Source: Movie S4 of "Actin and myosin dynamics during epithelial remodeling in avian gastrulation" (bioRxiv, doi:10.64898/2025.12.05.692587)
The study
The authors made transgenic Japanese quail lines with fluorescent reporters for actin and myosin, and film live gastrulating embryos cultured outside the egg at 38.5 °C to see how the cytoskeleton behaves while cells of the epiblast (the surface epithelium) divide, rearrange or leave the sheet.

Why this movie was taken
It looks at cells at the primitive streak, the region where epiblast cells leave the epithelium (ingression), in an untreated stage HH 3 embryo carrying two reporters. Myosin-tdTomato (magenta) is a tagged myosin regulatory light chain (MYL9); memGFP (green) is membrane-bound eGFP and labels cell membranes. Panels from left to right: merge, myosin, GFP. Confocal imaging, 3.8 s per frame; the printed clock (hour:min:sec) runs from 00:00:00 to 00:12:05. Scale bar 5 µm. White arrowheads mark cells of interest; yellow arrowheads mark membrane features of interest. Some frames in the file are repeats.

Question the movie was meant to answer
How do myosin and the cell membrane behave at the surface of cells at the primitive streak, and are their changes related in place and time?

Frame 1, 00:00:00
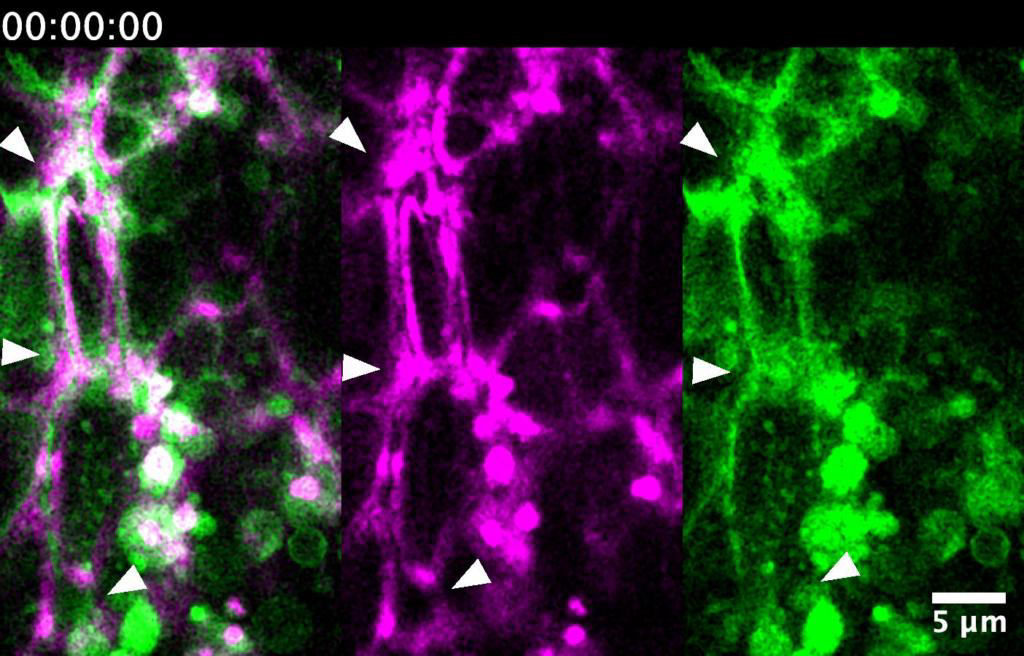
The epiblast is a polarised epithelial sheet whose cells are joined near their outer (apical) surfaces by junctions lined with actomyosin. At the primitive streak, cells shrink this surface, detach from their neighbours and move inward to form mesoderm and endoderm. Myosin II, reported here through its tagged light chain MYL9, pulls on actin; known from other epithelia, it can act as a junctional belt or as a pulsing medial network that gathers up the apex. A shrinking apex must also dispose of surplus membrane, by folding, protruding or internalising it, and memGFP lets us ask whether that happens where and when myosin contracts.

At this moment the sheet is unevenly loaded with myosin. Narrow, elongated apices are bordered by long myosin cables, in places paired along what looks like a single membrane line, as expected if each neighbour builds its own cortical belt. At the upper two marked cells, myosin and membrane are both concentrated in compact patches where cables converge, suggesting small, probably already constricted apices; the lowest marked site is less dense. Nearby larger apices have little medial myosin. Rounded bodies rich in membrane, many also containing myosin, crowd the surface; they could be blebs, shed fragments or dying-cell debris. One frame cannot show active contraction.

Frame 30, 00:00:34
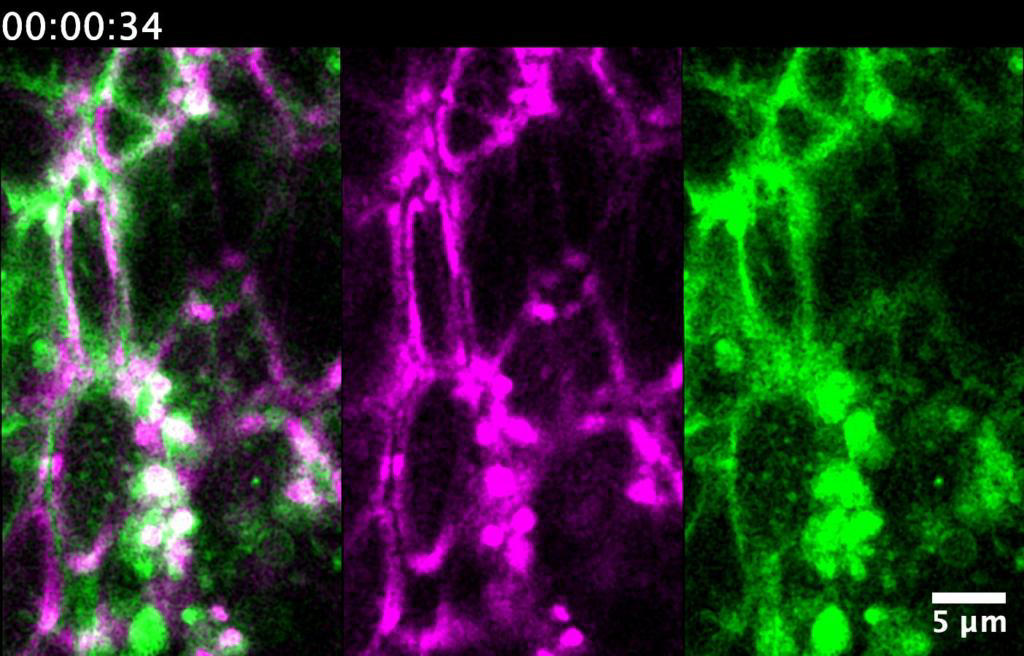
The uppermost marked cell resolves into a very small, belt-ringed apex, separate from the elongated apex just below it. As its dense myosin patch thins over half a minute, what remains is an arch around an opening about 1 µm wide and under 2 µm long, with its own line of low signal separating it from the elongated cell's belt. This fits an almost constricted cell whose apical pool is compacting or partly leaving the plane, next to longer-lived junctional cables. The patch at the second site also weakens. Some of the change may be a focal shift, because cell outlines sharpen and several rounded bodies alter together.

Membrane does not simply follow myosin down: memGFP stays strong around the tiny apex but not inside its opening, and a rounded membrane body with little myosin enlarges beside the second site. That body could be a bleb or a vesicle. Near the lowest marked site, myosin extends from a spot into a curved band along the neighbouring cell's end, and memGFP rises nearby. The elongated apex between the upper two sites, about 2.8 µm between its belts, has not narrowed, so net constriction is not yet demonstrated.

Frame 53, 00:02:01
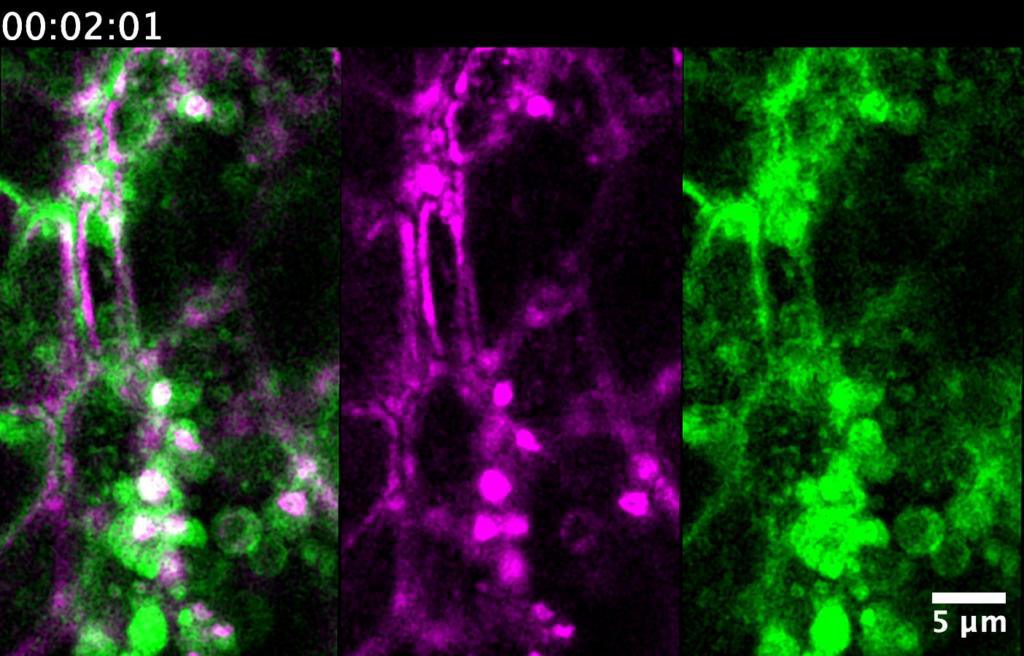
The uppermost marked cell closes its tiny apex. Its myosin ring tightens from an opening roughly 1 µm across to about 0.7 µm by 01:20, the hole disappears between about 01:35 and 01:50, and a solid, compact myosin ball remains at 02:01. memGFP fills in over the same spot and spreads into a dense, lumpy mesh around it, so here membrane accumulates as the ring shuts, as expected if a vanishing surface leaves membrane to fold or bleb. The sharp local change, with neighbouring cables still in view, favours contraction over refocusing.

The elongated apex below also narrows slightly, from about 2.8 to 2.5 µm between its belts, and tapers toward the second site while its long paired cables persist. Myosin at the second site keeps shrinking to small foci, and the curved band near the lowest site recedes, so the marked cells are not contracting in step. In the mouse streak too, neighbouring cells constrict asynchronously (PMC10171865).

Beside the closed apex, a myosin-poor wedge of memGFP becomes an arch with a thin process, possibly a fold or protrusion. Several rounded bodies show as membrane-bounded shells, one with a faint myosin rim, favouring blebs or vesicles over solid debris. Junctions fade as these shells sharpen, so a focal shift probably explains part of the wider myosin loss.

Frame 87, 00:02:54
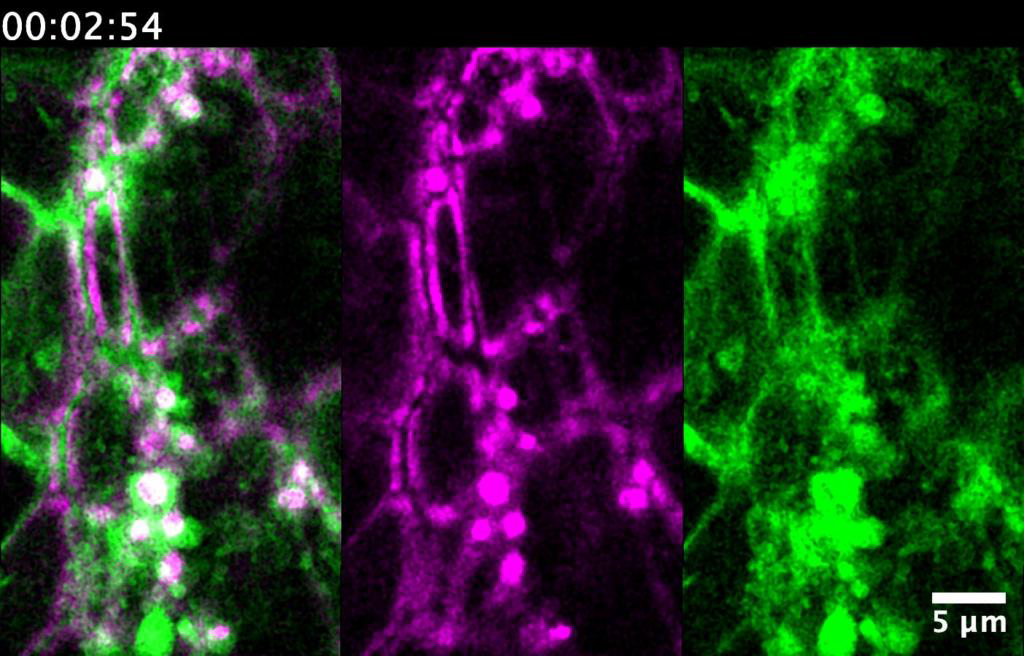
The cells' junctional actomyosin belts prove to have persisted all along: by 02:43 the cables that seemed to weaken are crisp again while the large membrane shells fade, so much of the earlier loss was a change of focal plane. Along the large apex below the elongated one, two myosin lines now flank a single memGFP line, supporting the idea that each neighbour builds its own belt.

The elongated apex is ringed by myosin converging at both ends and keeps narrowing slowly, to about 2.2 µm between its belts. Just above it, the closed upper apex holds its myosin as a smaller, rounder ball under a dense memGFP mesh. At the elongated cell's lower end, memGFP fills a seam that myosin leaves almost empty, probably folded or overlapping membrane between neighbouring belts. The arch beside the upper end has collapsed into a tapered wedge, consistent with a retracting fold, although refocusing could contribute.

At the lowest marked feature, a rounded membrane shell nearly 3 µm across appears beside the bright bodies at about 02:15-02:25, and by 02:50 a lumpy memGFP mesh over diffuse myosin has replaced it. This looks like surface blebbing over a small apex, though a ruffle or a focal change remains possible. Membrane accumulation and myosin therefore adjoin here without consistently overlapping.

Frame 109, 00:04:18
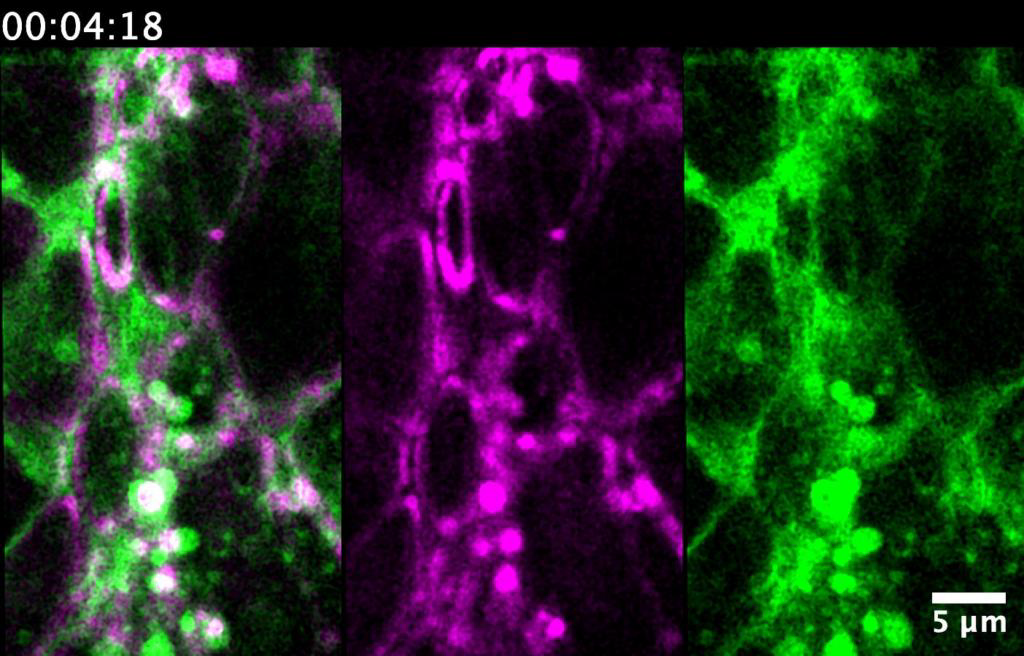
The elongated cell is now actively shrinking its apex, mainly along its length. Its lower end starts to withdraw almost at once, near 03:05, as the two long belts join into a thick myosin U, and that end then draws steadily toward the upper end. The opening shortens from nearly 9 to about 5.3 µm by 04:18, while its width falls only modestly. Myosin is dense at both tips, as if cables are shortening and compacting there; the upper tip now abuts the ball left by the closed apex above. The sustained, directional retreat favours contraction over simple refocusing, though tilting could contribute.

memGFP occupies the seam left behind the retreating end, where myosin is sparse. The membrane wedge beside the cell becomes restless: a small round profile shows at about 03:54, and by 04:18 a broad bulge is swelling from it. These suggest blebs or folds of neighbouring or surplus membrane.

The large cell farther down shows a different, transient response: diffuse myosin along its upper border condenses into an arch by 03:10-03:36, then breaks into foci. This resembles a junctional contraction pulse, although a focal change may exaggerate it, and its apex shows no matching sustained shrinkage.

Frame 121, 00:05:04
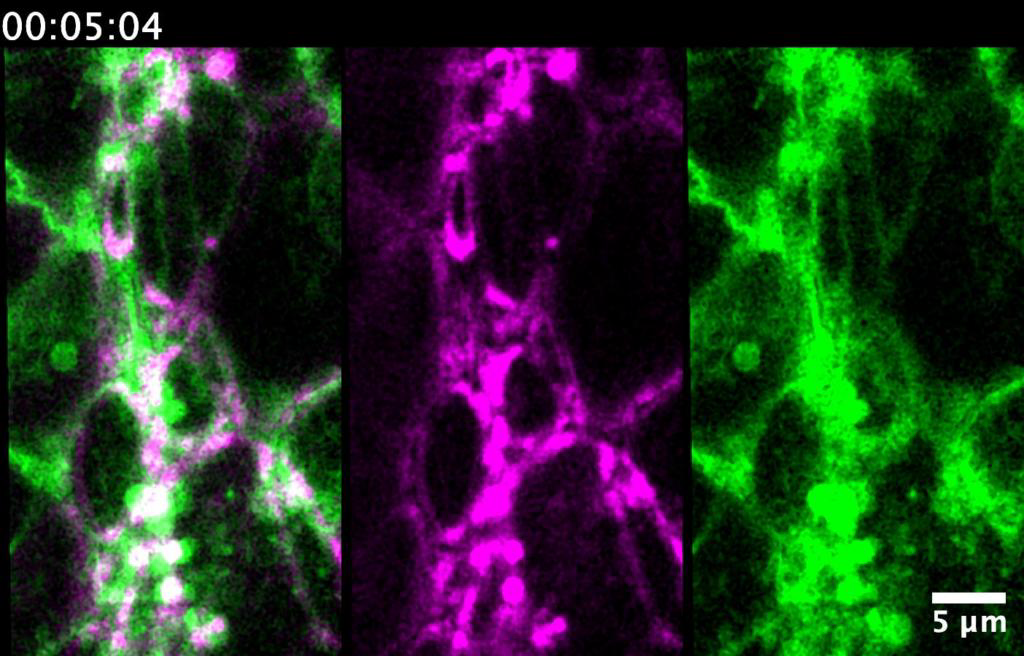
The elongated cell keeps shrinking its apex, and narrows it somewhat as well as shortening it. Its thick lower myosin end retreats about another 2 µm, steadily rather than in a jump, and the opening falls from roughly 5.3 to 4.2 µm long because both ends shift, while the neighbouring oval apex stays about the same size. That contrast favours local contraction over a general focal shift. Behind the retreating end, memGFP resolves into fine parallel strands with little myosin, probably membrane stretched or folded along the closing seam.

Beside the closing cell, membrane goes through what looks like a bleb cycle: the bulge rounds into a loop 2-3 µm long by 04:25, is hollow at 04:40, and has collapsed into a small stub by about 04:50-05:00, leaving a jagged membrane line. No matching myosin ring is seen. Known blebs expand over 10-30 s and retract over one to two minutes (PMC4632591), so the swelling fits and the collapse is quick; a passing fold is the alternative.

Farther down, myosin and membrane rise together. From about 04:41, scattered myosin foci join into a thick branched cable between a small rounded apex and the oval one, and memGFP builds up there too. The large cell's upper border re-forms its myosin arch. Crowded bodies blur together and some paired cables fade, so a focal change may contribute.

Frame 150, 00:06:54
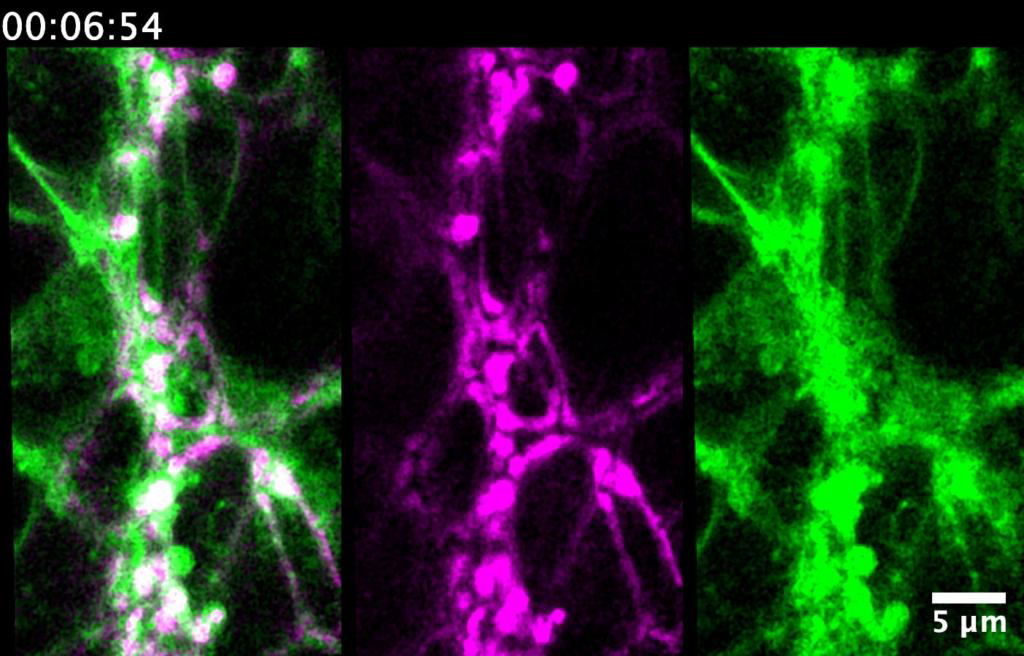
The elongated cell is finishing the collapse of its lower apical end. Its myosin U closes into a compact ball by about 06:16, and the ball then nearly stalls, so retreat has slowed to little more than 1 µm over the interval. The side cables thin to faint lines while a separate upper spot remains, so the two tips have not met. Myosin has probably been gathered into the tip as the belt shortened, but some side cable could have disassembled or left focus.

Membrane builds up once the tip has compacted: memGFP around the ball rises clearly from about 06:10, and the jagged line from the neighbouring surface smooths, then pulls straight by 06:35-06:54, as if slack membrane is being drawn taut. Behind the ball, the parallel strands blur into a broad, myosin-poor band. Alongside it, a second thin myosin cable becomes visible by about 06:40, running up the edge of the adjoining apex from a thick bulb at its lower corner.

Farther down, the branched cable beside the small apex breaks into foci as a sharper belt outlines that apex, which narrows from nearly 4 to about 2.7 µm. The large cell's myosin arch persists throughout, while thin, straight cell borders come into view beneath it. The oval apex's fading outline may be refocusing.

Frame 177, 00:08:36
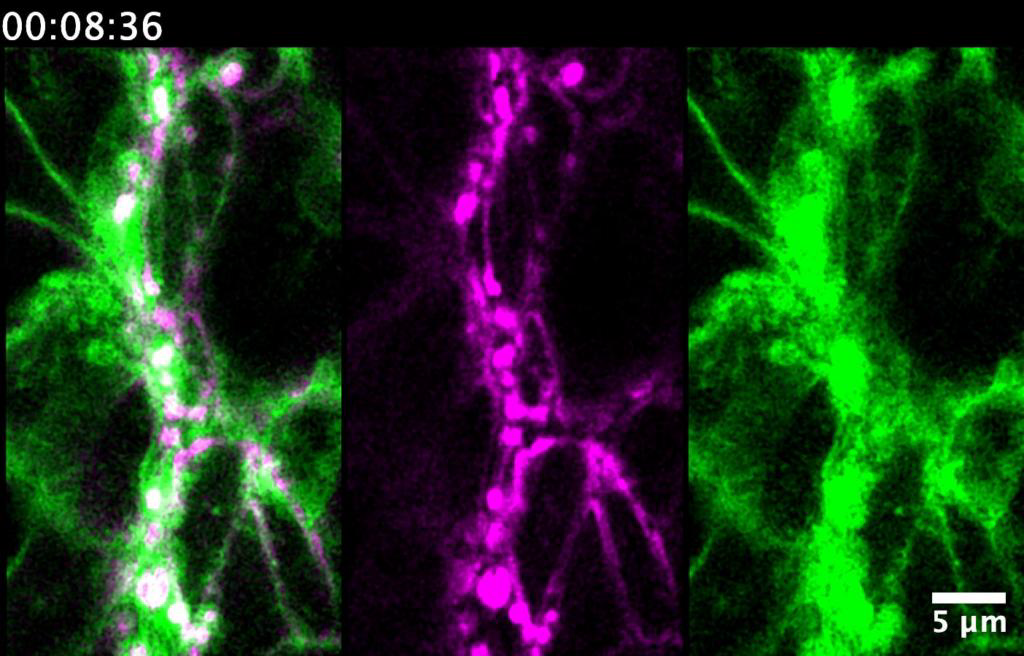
The elongated cell resumes closing its apex after a pause, now from both ends. Its compact myosin ball barely moves until about 07:28, then creeps roughly 1 µm toward the upper spot, which shifts nearly as far toward it, so the gap between their centres falls from about 4.5 to 2.5 µm. The ball also elongates, as if pulled along the remaining belt. memGFP builds into a broad, dense patch beside and behind it, spreading beyond the myosin, consistent with surplus apical membrane folding up as the surface disappears. Completed ingression is not yet shown.

The neighbouring cell ruffles or protrudes its membrane: from 07:43 a lumpy memGFP-rich margin grows toward the taut membrane line, with almost no matching myosin. This is probably actin-driven or bleb-like, although a focal shift could reveal it. A rounded membrane body, already present within that neighbour's outline, lies against the base of the ruffle.

Farther down, the small belt-ringed apex keeps constricting, its lower half narrowing from about 2.7 to 1.5 µm as faint myosin foci appear inside it. It draws out into a longer, thinner shape, so its side belts are coming together while medial myosin may help. The large cell's upper myosin patch thins and fragments from about 08:02.

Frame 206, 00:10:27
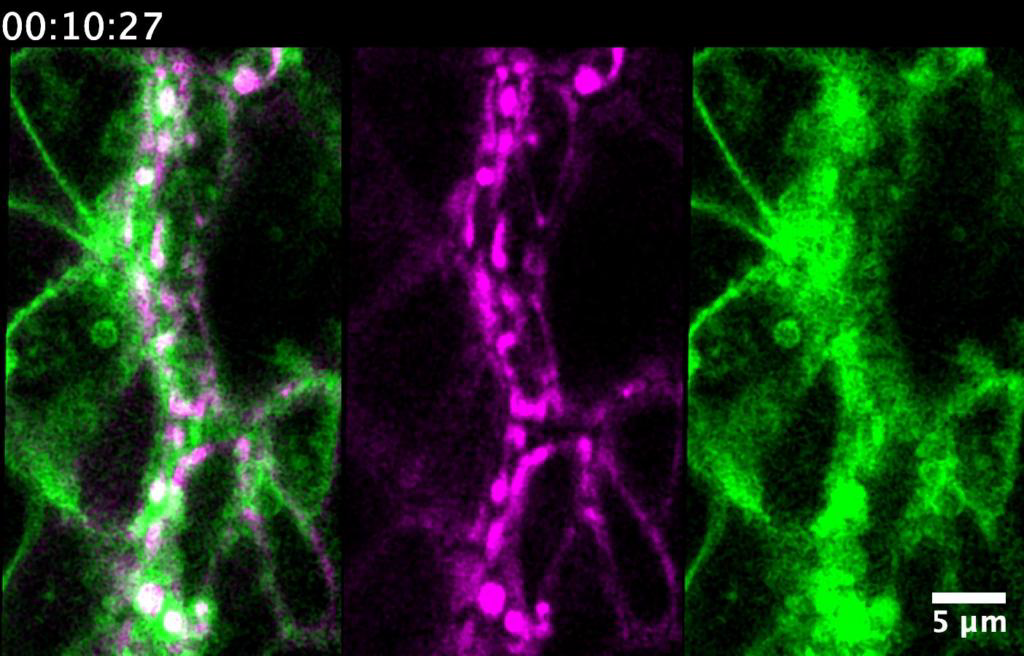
The elongated cell finishes merging its two apical ends early in this interval: the myosin ball and upper spot join into one band, about 4.3 µm long, by 08:51-09:06. The band holds until about 09:50, then its lower part fades into a diffuse halo by 10:27 while the upper spot beside it stays bright. Because nearby cables stay strong, the fading fits the closed apex sinking below the plane or its myosin disassembling; ingression itself is still not shown. memGFP stays dense over the site until the myosin has largely faded, then thins to a mesh where neighbours' borders converge.

Alongside, a second myosin cable begins to collapse. The bulb at its lower end draws upward by about 2 µm, and by 10:27 the cable has separated from its upper attachment and shortened to a streak of roughly 3.4 µm. It is probably the border of another narrow apex shortening from one end, as the elongated cell did.

The neighbouring cell withdraws its ruffled membrane: the margin turns spiky by 08:55 and recedes to a clean border by 10:27. The rounded membrane body at the ruffle's base, about 1.7 µm wide with almost no myosin, is left standing clear. It was there before the ruffle, so it was not made by it; it could be a vesicle or a bleb in cross-section.

Farther down, the small belt-ringed apex narrows to about 1 µm, and the large cell's myosin arch breaks apart late.

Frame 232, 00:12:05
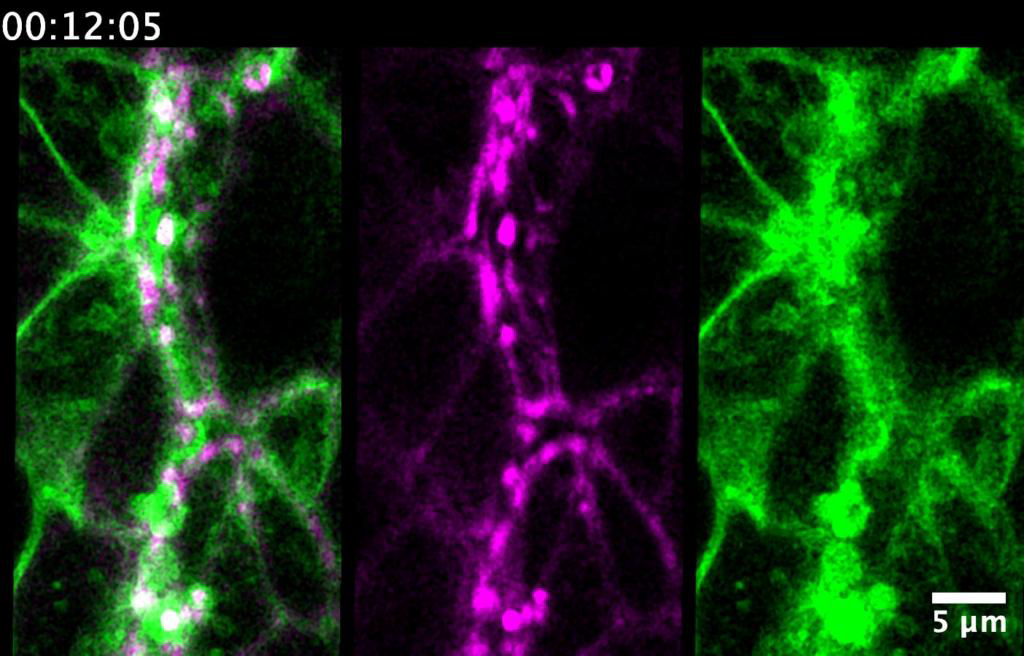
The second myosin cable finishes collapsing: its streak shortens into an isolated compact oval under 2 µm long by about 11:40 and stays so to 12:05. This oval comes from that cable, not from the elongated apex, whose own ball has faded almost completely. It resembles the ball the elongated cell formed as its belt was gathered up, so another narrow apex is probably closing beside the first. memGFP over both becomes a dense star where several neighbours' borders converge, consistent with neighbours meeting over closed or closing apices and surplus membrane folding there. No cell is seen leaving the sheet, and myosin dims across the whole field, so fading alone is weak evidence of ingression.

Short memGFP spikes fan out beside the star at about 11:16-11:31, then vanish, suggesting brief ruffling with no matching myosin. The long-lived rounded body in the neighbouring cell stays recognisable until about 11:35, then dims with little shrinkage. It may be moving inward or out of focus, so uptake remains unproven.

Farther down, the small belt-ringed apex closes to an oblique slit about 0.7 µm wide in its lower half. The spikes on a neighbouring border retract into a smooth arch by 12:05. A dense membrane patch in the myosin-rich column opens into a lobed, hollow, myosin-poor body, probably a bleb or vesicle, while the large cell's broken myosin arch becomes more continuous.

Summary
Epiblast cells at the streak are ringed apically by junctional actomyosin belts, and shrinking these surfaces is the first step of ingression. Here narrow, myosin-rich apices form a column between larger cells with little medial myosin, and several of them constrict one after another. The uppermost marked cell closes first: its tiny myosin ring shuts to a solid ball by about 01:50 as a memGFP mesh covers it. The elongated cell below narrows slowly, from about 2.8 to 2.2 µm by 02:54, then from about 03:05 shortens strongly as its lower belt forms a thick U that retreats. The opening falls from nearly 9 µm to about 4 µm by 05:04, and the U compacts into a ball by about 06:16. Retreat nearly pauses until about 07:28, resumes, and the two ends merge by 08:51-09:06. The ball then fades from the plane by about 10:25. A second cable beside it collapses from its lower end into a compact oval by about 11:40, and a small ringed apex farther down narrows from nearly 4 µm at 05:04 to under 1 µm at 12:05. Membrane gathers over the closing sites and forms a dense star at 12:05. No cell is seen leaving the sheet.

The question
The movie answers this partly. Myosin and membrane remodel together around shrinking apices, but their peaks often sit side by side and differ in time. At the uppermost cell, membrane fills in as the ring shuts. At 05:04 myosin fills the elongated cell's retreating tip while memGFP strands occupy the seam behind it; a bleb-like loop has just swollen and collapsed beside it, with no myosin ring. memGFP around the tip rises mainly after about 06:10, once myosin has compacted, then stays high while the myosin ball fades after 09:50. This order suggests that contraction creates surplus membrane, which blebs or folds. The ruffling neighbour at 08:36 has almost no matching myosin, so not all membrane activity is locally myosin-linked. One plane, focal drift, falling myosin brightness and few cells leave cause, membrane fate and completed ingression unresolved.

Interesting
The elongated apex closes mainly along its length and largely from one end, with a pause, and the cable beside it later shortens in the same lopsided way. Mouse streak cells also constrict in pulses, through junctions that shrink asynchronously (PMC10171865), but over 25-90 minutes, so this movie probably catches only the final steps. Uneven tension or anchorage could explain the asymmetry. I am confident of the pattern in the first cell, moderately in the second, less of the cause. Laser cuts at each end, with z-stacks tracking many cells, would test it.

Beside the closing apex, a membrane loop 2-3 µm long swells and collapses between about 04:18 and 05:00. The timing is close to that of known blebs, which expand in 10-30 s and are thought to be pulled back by a newly formed, myosin-driven cortex (PMC4632591); here no myosin shell is visible. I am moderately confident that it is a bleb rather than a fold. An actin reporter, with faster three-dimensional imaging, would tell these apart, and lowering contractility should reduce it if cortical pressure is the cause.

A rounded membrane body about 1.7 µm wide persists within a neighbour's outline from about 03:05 to past 11:30, before, during and after that cell ruffles. It is therefore not a product of the ruffle, and its long life argues against an ordinary short-lived bleb; a large vesicle or an attached fragment is possible. Other bodies crowd the column, some contain myosin, and one near the top shows a hollow myosin rim at 12:05. I am confident these bodies exist, not what they are. Fluid-phase dextran, a caspase marker and z-stacks would test uptake, cell death and connection to living cells.

